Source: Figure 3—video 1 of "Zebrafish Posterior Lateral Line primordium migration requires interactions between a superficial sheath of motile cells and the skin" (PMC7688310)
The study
The authors use live imaging of zebrafish embryos to examine how the posterior lateral line primordium, a group of about 100–150 cells that migrates along the body between the overlying skin and the underlying somites, interacts with the tissue around it. They look in particular at flat primordium cells lying just under the skin.

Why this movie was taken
It is part of the basic description of these superficial cells, with no drug treatment and the skin in place. The embryo is double transgenic: LifeAct-Citrine (green) labels F-actin in the primordium, driven by cxcr4b regulatory elements; lyn-mScarlet (magenta) labels membranes, driven by the claudin b promoter, which is active in the primordium and the periderm (outer skin layer). In the matching figure, magenta marks the skin. Single panel: a Z-projection of processed Airyscan confocal slices next to the skin. The printed clock runs from 0 to 295 s, about 5 s per distinct frame. Scale bar 10 µm. The figure's plot puts the normal migration direction to the right; the movie's orientation is not stated.

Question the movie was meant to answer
What does F-actin do at the surface of the primordium facing the skin, and does any activity there have a preferred direction?

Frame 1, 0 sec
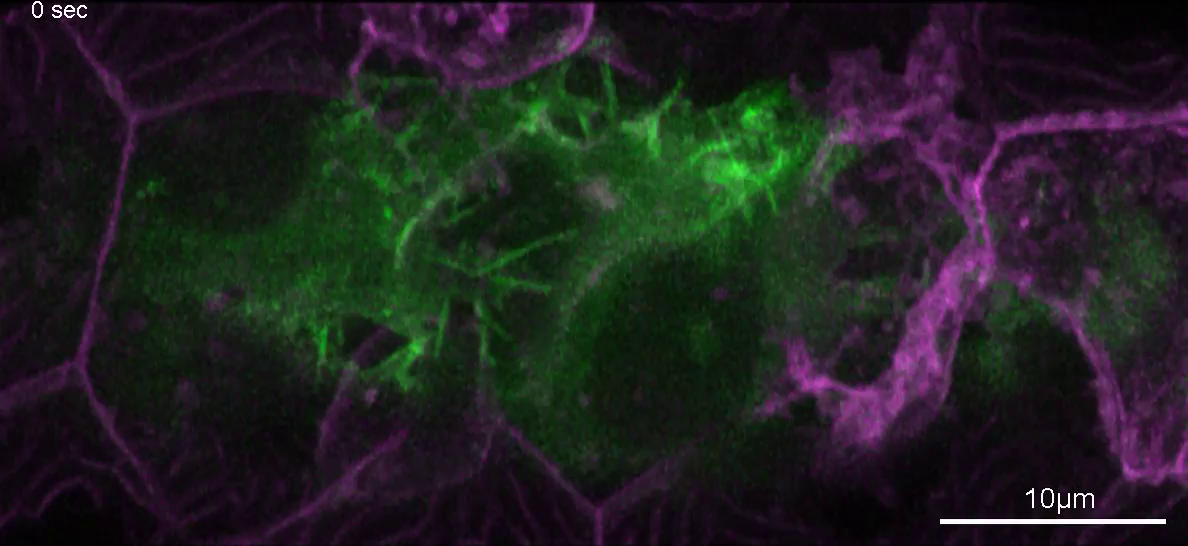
The posterior lateral line primordium travels as a cohesive group, squeezed between the skin and the somites. From other work, chemokine signalling through Cxcr4b and Cxcr7b guides it along a Cxcl12a stripe (PMC1847803), but guidance only becomes movement if actin-driven protrusions gain traction on something. The usual focus is the basal side; this movie asks whether the flat cells under the skin also build protrusions, and whether these point in a consistent direction.

LifeAct-Citrine reports F-actin in the primordium, and lyn-mScarlet outlines the overlying skin: straight junctions meet at polygon corners, and the fine curved lines are probably periderm microridges. The broader, ragged membrane bands may be overlapping or folded skin, though lyn-mScarlet is also made by the primordium.

The superficial cells already hold a structured actin network. Diffuse signal fills their thin bodies, while thin, straight, filopodium-like bundles a few micrometres long project from margins and cross dimmer areas. One cell region concentrates F-actin in a dense patch with curved ribbons and short spikes, perhaps a ruffling lamellipodium pressed against the skin. The smooth, rounded dim areas are probably nuclei or thicker cell bodies rather than gaps in the sheet. One frame cannot show whether these structures are growing, retracting or flowing, nor which way the primordium is heading.

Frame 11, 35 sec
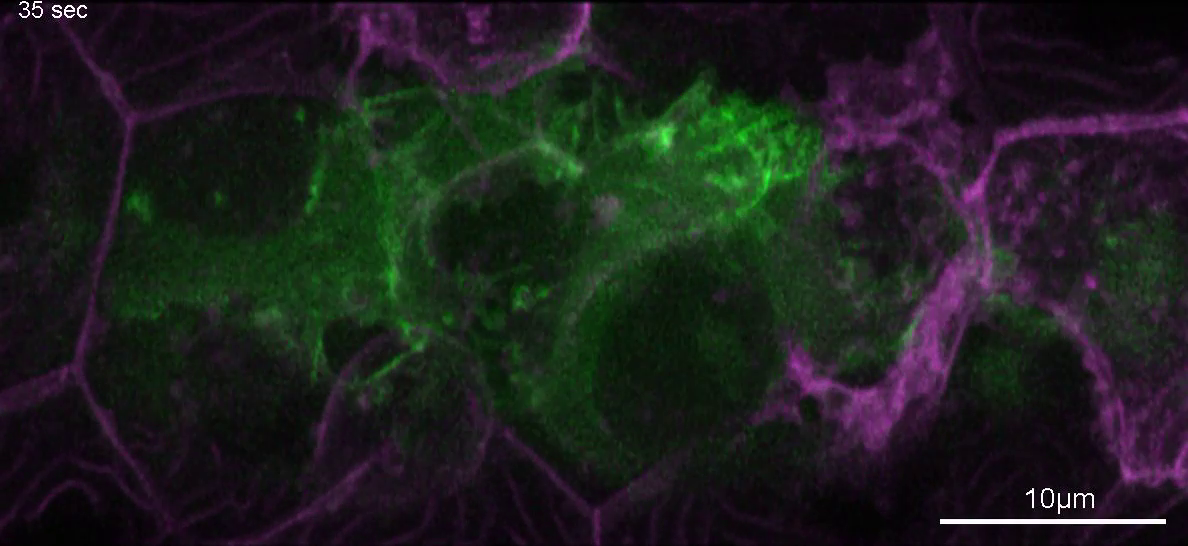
The superficial cells are remodelling their actin within seconds, while the skin junctions around them barely move, so the primordium cells are active beneath a nearly stationary roof. The long F-actin bundles that cross the dim area in the middle of the group fade and shorten over about 30 s, leaving short, curled remnants. A border sharpens around part of this area, so it is probably the thicker body of a neighbouring cell and the bundles lay over or under it. The loss probably reflects filopodia retracting or disassembling, although bundles tilting out of the imaged slices would look similar.

The dense patch stays active but changes form: its compact foci and spikes give way to a fan-shaped mesh reaching toward the neighbouring skin membrane. Beside it, a marginal spike persists while a thin F-actin sheet fills the notch between them. This supports the earlier suggestion of a ruffling lamellipodium, perhaps with branched, Arp2/3-driven assembly between bundles. Elsewhere, a ragged margin loses many spikes and condenses into a narrower F-actin line.

The sheet expands mainly on one side, but one cell over 35 s cannot establish a shared direction.

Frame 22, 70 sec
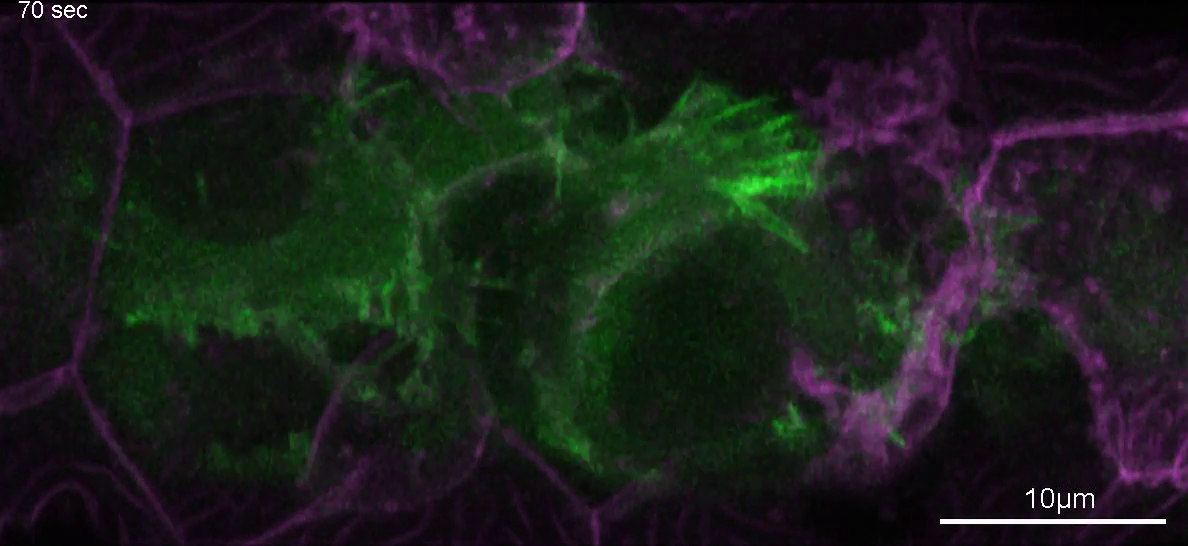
The most active superficial cell reorganises its actin from a mesh into aligned bundles, while the front of its protrusion barely advances. Over 35 s, the curved ribbons in the fan give way to near-parallel F-actin ribs that converge on a dense base and splay toward the neighbouring skin membrane. This probably reflects formin- or fascin-type bundling of a branched network, though ruffles folding against the skin could also produce ribs.

From the fan's flank, the cell pushes out a finger a few micrometres long. It begins as a faint stub, lengthens until about 55–65 s, then holds. Its outward growth argues for active polymerisation rather than a retraction fibre.

A second cell raises a comb of short spikes along its margin, and small F-actin foci brighten elsewhere, so several cells are active. The fan and finger extend broadly to the same side, but the comb points across that axis, so direction is not yet uniform.

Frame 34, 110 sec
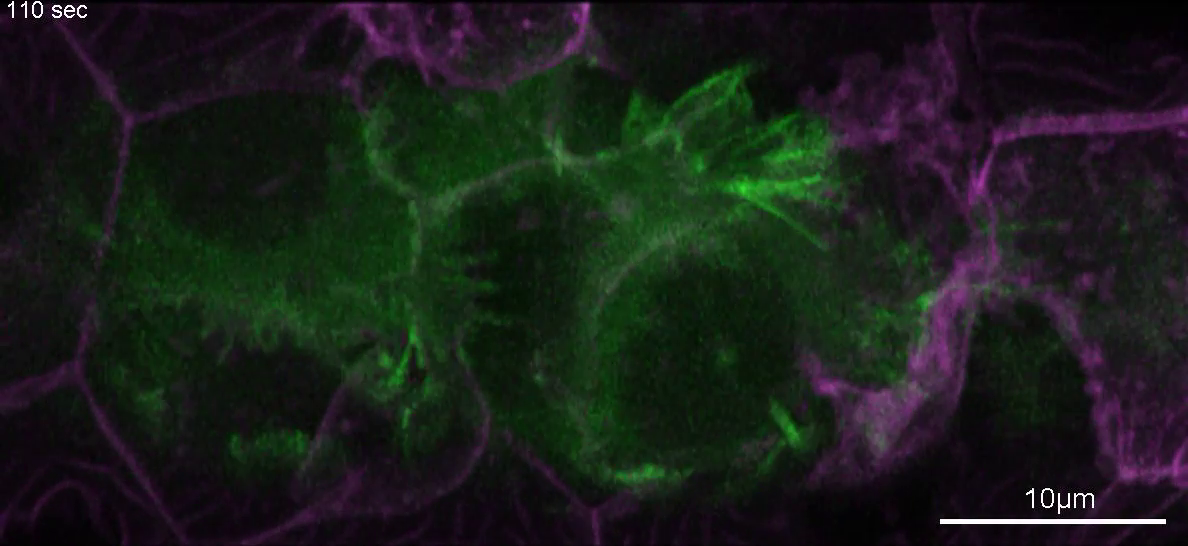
The superficial cell splits its fan into two competing protrusions instead of advancing it as one front. From about 80-85 s, the upper flank extends into a separate lobe, which by 110 s is a thin sheet edged by F-actin bundles and folded, with a cleft between it and the original fan. The fan's tips gain less than a micrometre and its dense base stays in place, so assembly is probably offset by retrograde flow or turnover, though flow is not resolved here. The finger lasts throughout, thinning to a straight bundle and lengthening slightly, so it outlives the surrounding ruffles.

Other cells use shorter-lived structures. Beside the skin membrane band, an angular F-actin ribbon brightens by 85–95 s and disperses by 110 s. The earlier marginal comb softens, while parallel spikes form over the dim body of the central cell, clearest from about 95 s. Their owner is not clear, but they point broadly the way the fan does. Another margin raises a pair of bundles in a V that does not fit that axis.

Since the start, borders between primordium cells have shifted by very roughly 1 µm toward the fan's side, while skin junctions have moved by no more than about 0.3 µm. The fan and the parallel spikes therefore probably face forward.

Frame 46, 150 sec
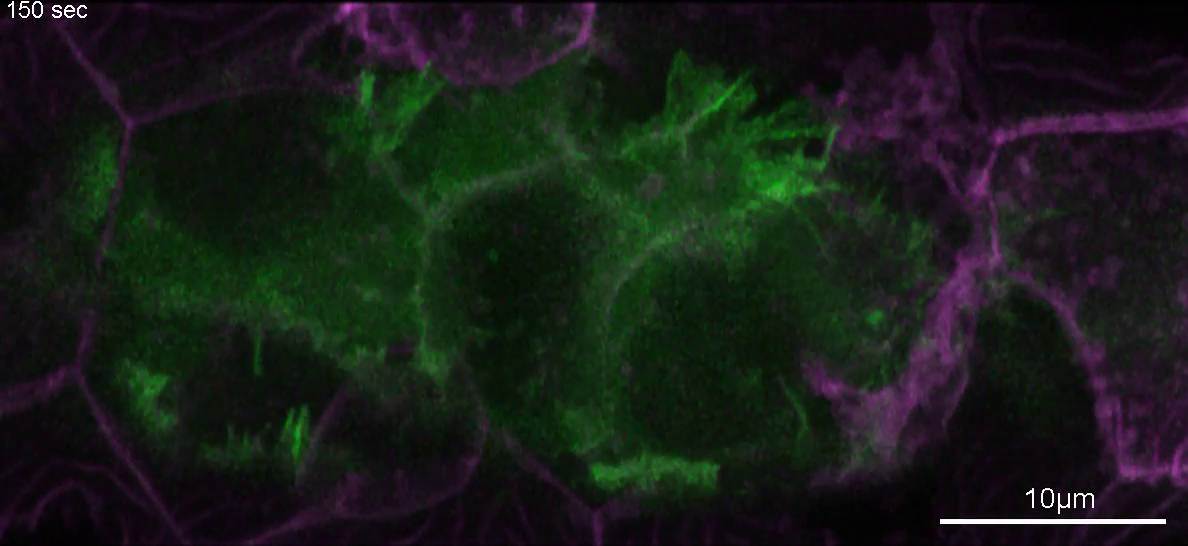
The superficial cells take down older protrusions while building new ones at other margins, so F-actin is being redistributed rather than simply lost. In the most active cell, the fan's ribs thin and gaps open between them, leaving a dense basal focus and, from about 140 s, a short bundle bridging the tips beside the skin membrane. The side lobe keeps its stout bundle while its sheet broadens. The basal focus moves roughly 1 µm forward between 115 and 145 s although the fan's tips gain almost nothing. The long finger dims from about 125 s and bends by 135 s, its base carried along with the fan while its tip stays nearly in place. It therefore swings toward the cell's flank, perhaps because its tip is held by the skin or a neighbouring cell, though weakening of the bundle could also let it bend.

Elsewhere, a marginal F-actin band lengthens steadily from about 3–4 to nearly 6 µm, perhaps a thin lamellipodium or ruffle. New bundles and patches brighten along several other margins, including upright spikes in a neighbouring cell.

The parallel spikes that faced the fan's way fade by about 130 s, and the new structures face various ways, which weakens the case for a shared direction.

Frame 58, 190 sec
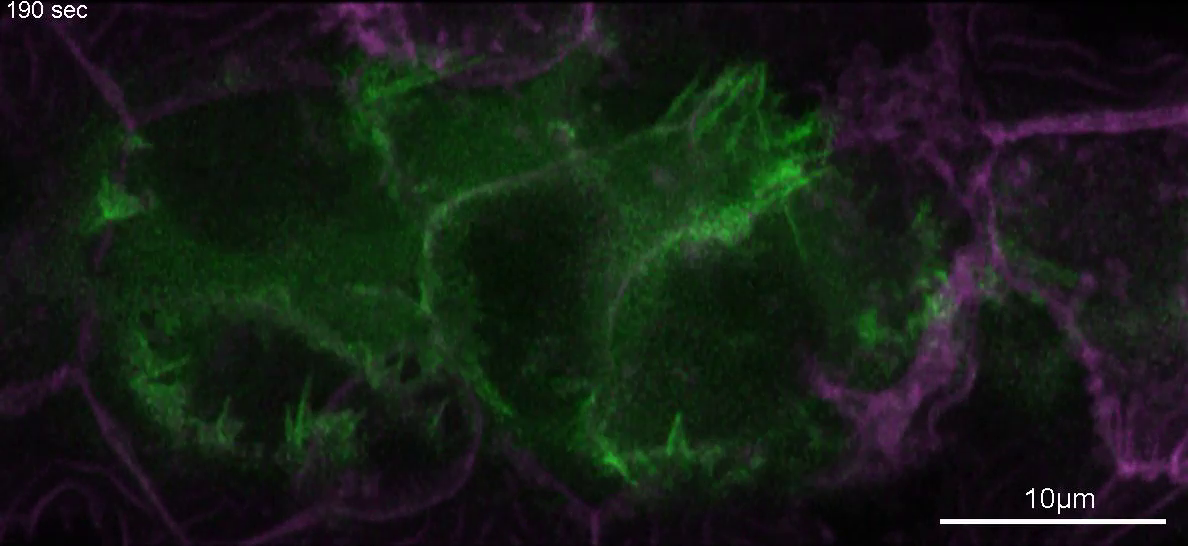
The most active superficial cell rebuilds its fan in place, so last interval's thinning was a phase of turnover rather than the end of the protrusion. By 165–175 s, F-actin fills the gap and joins the fan to the side lobe as one ragged sheet, which by 190 s carries fresh bundles. The bundle at the gap's outer edge fades by about 175 s, then a fainter line returns there by 185–190 s; the front gains no net ground. The basal focus meanwhile stretches into a band along the cell margin. The finger persists as a thin bundle nearly 3 µm long, now swung steeply from the fan's flank over the neighbouring cell, so it has outlasted a full cycle of fan breakdown and refilling. Recycled actin probably feeds reassembly, perhaps with Arp2/3 refilling the sheet and bundlers restoring the ribs.

The long marginal band, by contrast, fragments from about 165 s and raises a short spike by 185 s. At the opposite end of the group, diffuse F-actin that lay outside a skin junction condenses into a patch that crosses it toward the group, consistent with a protrusion advancing beneath the periderm. It faces the fan's way, but the band's spike does not, so shared polarity remains unproven.

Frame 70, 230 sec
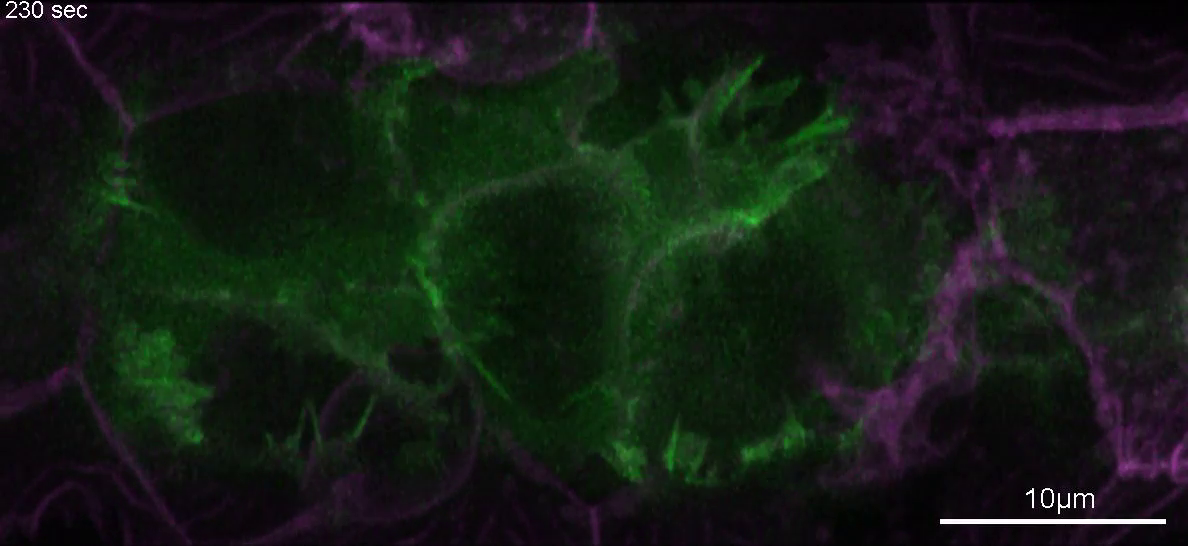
The superficial cells pass through another round of protrusion remodelling, and a second broad sheet now forms far from the fan. At the far end of the group, scattered marginal spikes give way by about 200 s to a compact, finely ribbed F-actin patch. By 230 s it has widened into a ragged sheet with its serrated edge facing broadly the fan's way, probably a branched network spreading under the skin. The edge points across the dim body of a cell, so the sheet may belong to that cell or to one behind it. This modestly strengthens the case for a shared forward direction.

The fan itself splits again: its rejoined sheet opens into separate prongs as F-actin gathers into fewer, stouter bundles, and the upper prong gains about 1 µm. The finger is gone by about 205 s, and the basal band narrows. Along the central cell's border, a stout bundle about 4 µm long forms and begins to thin by 230 s, perhaps cortical reinforcement.

The margin that lost its band keeps its spike and assembles a new ribbon from 210 s, suggesting repeated local assembly. The patch crossing the skin junction narrows into a spike pointing the fan's way, then a short comb. Foci beside the skin membrane band disperse, so protrusion lifetimes still differ by site.

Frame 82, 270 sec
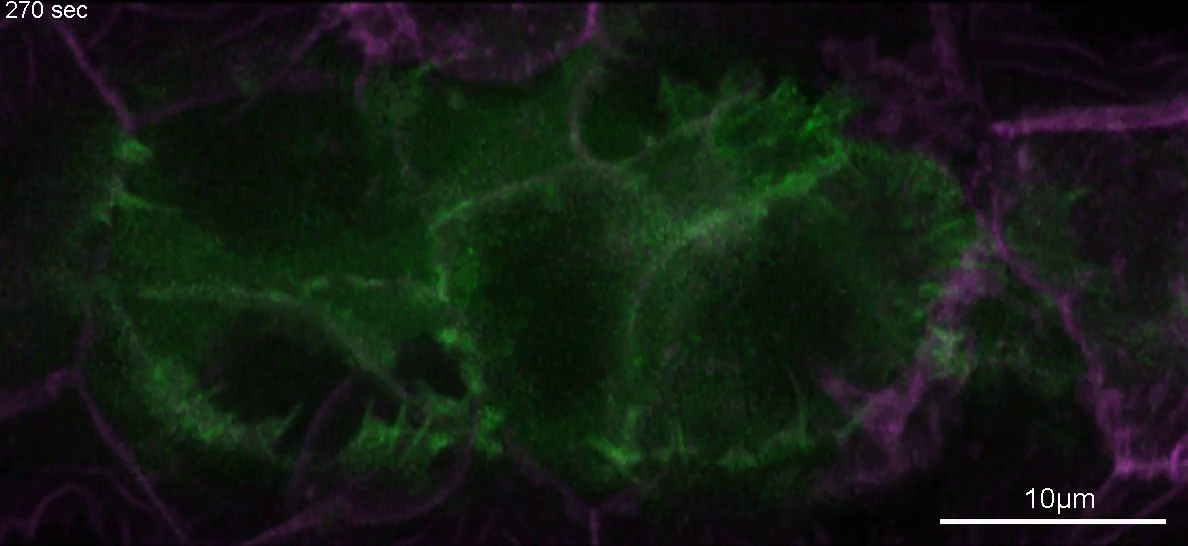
The superficial cells shift from stout bundles toward finer, sheet-like F-actin, and a third protrusive margin becomes prominent. The cell beyond the fan's flank, bordering the skin membrane band, raises short spikes by about 250 s. By 265–270 s they form a bristled fringe radiating toward the skin junction, with a small F-actin patch persisting where the margin meets the band. This fringe faces broadly the fan's way, which adds support for a shared forward direction, though its bristles splay.

The fan's two sides now behave differently. The upper prong's tip draws back by somewhat under 1 µm by about 245 s, and from 260 s this side breaks into a finely serrated mesh. The lower prong instead extends by about 1 µm by 250 s and holds its ground as a hooked band. Bundle disassembly with branched regrowth probably explains the upper side, while the lower bundle stays supplied or better anchored.

The ragged sheet at the far end of the group spreads along its margin by 250–255 s and grows more diffuse. Nearby, paired spikes collapse by about 250 s, while another persists as mesh fills in around new spikes, suggesting filopodia embedded in a lamellipodium. The F-actin line along an adjoining cell–cell border also sharpens, probably cortical or junctional reinforcement.

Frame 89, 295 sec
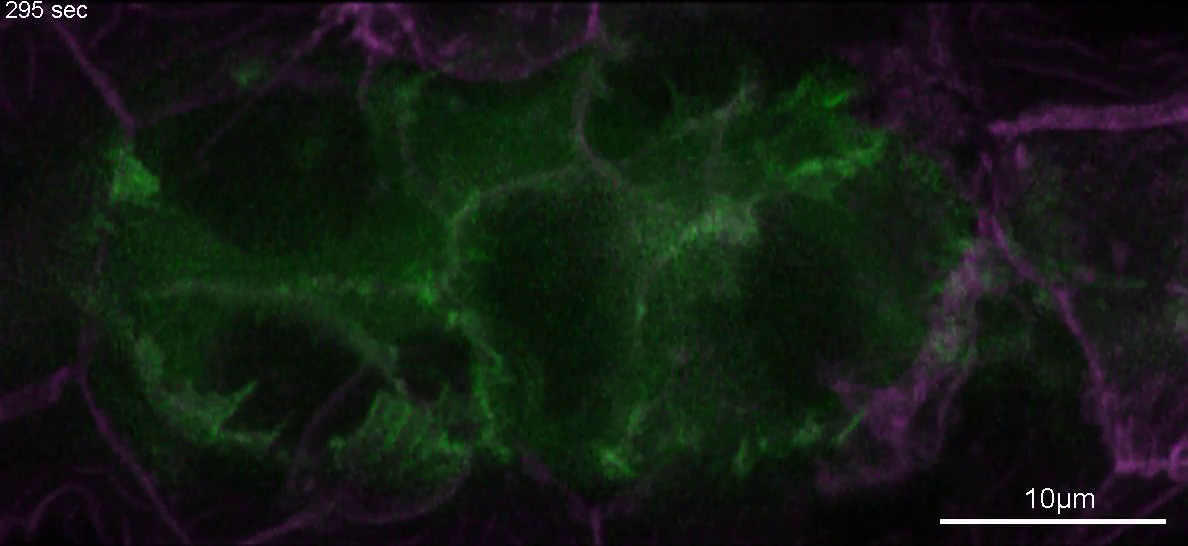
The superficial cell splits its fan again, and one branch gains ground quickly. Its serrated mesh resolves from about 285 s into an outer cluster of bundles and a stout lower band. The band's tip extends by just over 1 µm toward the skin membrane, mostly between 285 and 290 s, while its inner end separates from the F-actin along the cell border. That border broadens into a patch rich in both F-actin and membrane, perhaps overlapping cell edges. Bundling of the mesh probably drives the split.

The bristled fringe beside the skin membrane band fades by 290-295 s, so it was short-lived. At the far end, the diffuse sheet sharpens into a pointed lobe facing broadly the fan's way. Nearby spikes are absorbed into a ribbed sheet, and the forked spikes at the skin junction merge into a compact wedge.

Over 295 s, several cells have built rapidly renewed protrusions under a nearly still periderm. Borders between primordium cells have moved about 2–4 µm toward the fan's side while skin junctions shifted by 0.3 µm or less, so the group is advancing that way. The larger sheets share this forward bias, the small spikes less so. Whether they pull on the skin remains untested here.

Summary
The superficial primordium cells slide under the periderm as flat, actin-rich cells that continually rebuild thin protrusions. At 0 s, F-actin forms filopodium-like bundles across the dim body of a central cell and a dense patch in one cell. By 70 s this patch is a ribbed fan with a flank finger; by 110 s it has a side lobe, and by 150 s its ribs have thinned. It refills by about 190 s, splits into prongs by 230 s, becomes partly a mesh at 270 s and splits again by 295 s. The finger lives from about 40 to 200 s, its tip nearly fixed while its base moves forward with the fan, so it swings to the flank. Other cells raise combs, marginal bands and spikes, and a second broad sheet forms by 230 s. Probably, branched assembly makes the sheets and bundling makes the ribs.

Borders between primordium cells shift about 2–4 µm toward the fan's side over the movie, while skin junctions move by 0.3 µm or less. That is about 0.4–0.8 µm per minute, somewhat below the roughly 60 µm per hour reported for wild-type primordia (PMC13286361). The fan tip gains about 3 µm, similar to the borders, so most of its net gain is probably the cell's own advance: the fan is rebuilt at the front rather than running ahead.

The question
The movie answers the activity part clearly and the direction part partly. Superficial cells build filopodium-like spikes, ribbed fans and lamellipodium-like sheets against the skin, turning over in seconds to a few minutes (70, 150, 230 and 295 s). The largest protrusions share a bias: the fan throughout, the far-end sheet at 230–295 s and the fringe at 265–270 s. They face broadly the way the cell borders move, so the bias is forward. In a companion movie of a single labelled cell (Figure 3—video 2), a similar ribbed fan comes to occupy the front of an advancing cell, which agrees. However, the comb at 70 s, and the upright spikes and lateral band at 150 s, do not fit it. A few cells, unquantified, cannot establish polarity for the whole group, and the movie does not test whether these protrusions pull.

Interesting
1. One cell rebuilds its fan at the same margin through repeated splitting and refilling. This could mean a stable polarity cue acting on an excitable actin network. I am confident of the recurrence, not of the cause. Frames 5 s apart do not resolve flow, but faster imaging of such protrusions (Figure 3—video 3) shows F-actin moving rearward, so flow probably helps turn the fan over. Longer movies with Rac or PI3K reporters, and Cxcl12a or Cxcr4b perturbation in mosaic cells, would test the cue.

2. Neighbouring cell borders become sharper in F-actin and membrane, notably by 230–295 s, although both labels dim overall. This could reflect junctional reinforcement linking protrusive cells, or a shift in the imaged depth; confidence is low. Volumetric imaging with cadherin and myosin reporters would separate these.

3. At the end opposite the fan, F-actin crosses a skin junction toward the group and repeatedly gathers there, forming a patch (190 s), a forward-pointing spike (210 s), a comb (230 s) and a wedge (295 s). It may be the front of a following cell. The protrusion could be sensing the junction's topography or adhesion there, or the overlap could be chance. Confidence is low to moderate. Mapping protrusions against skin junctions across embryos, with adhesion and matrix reporters, would test this.

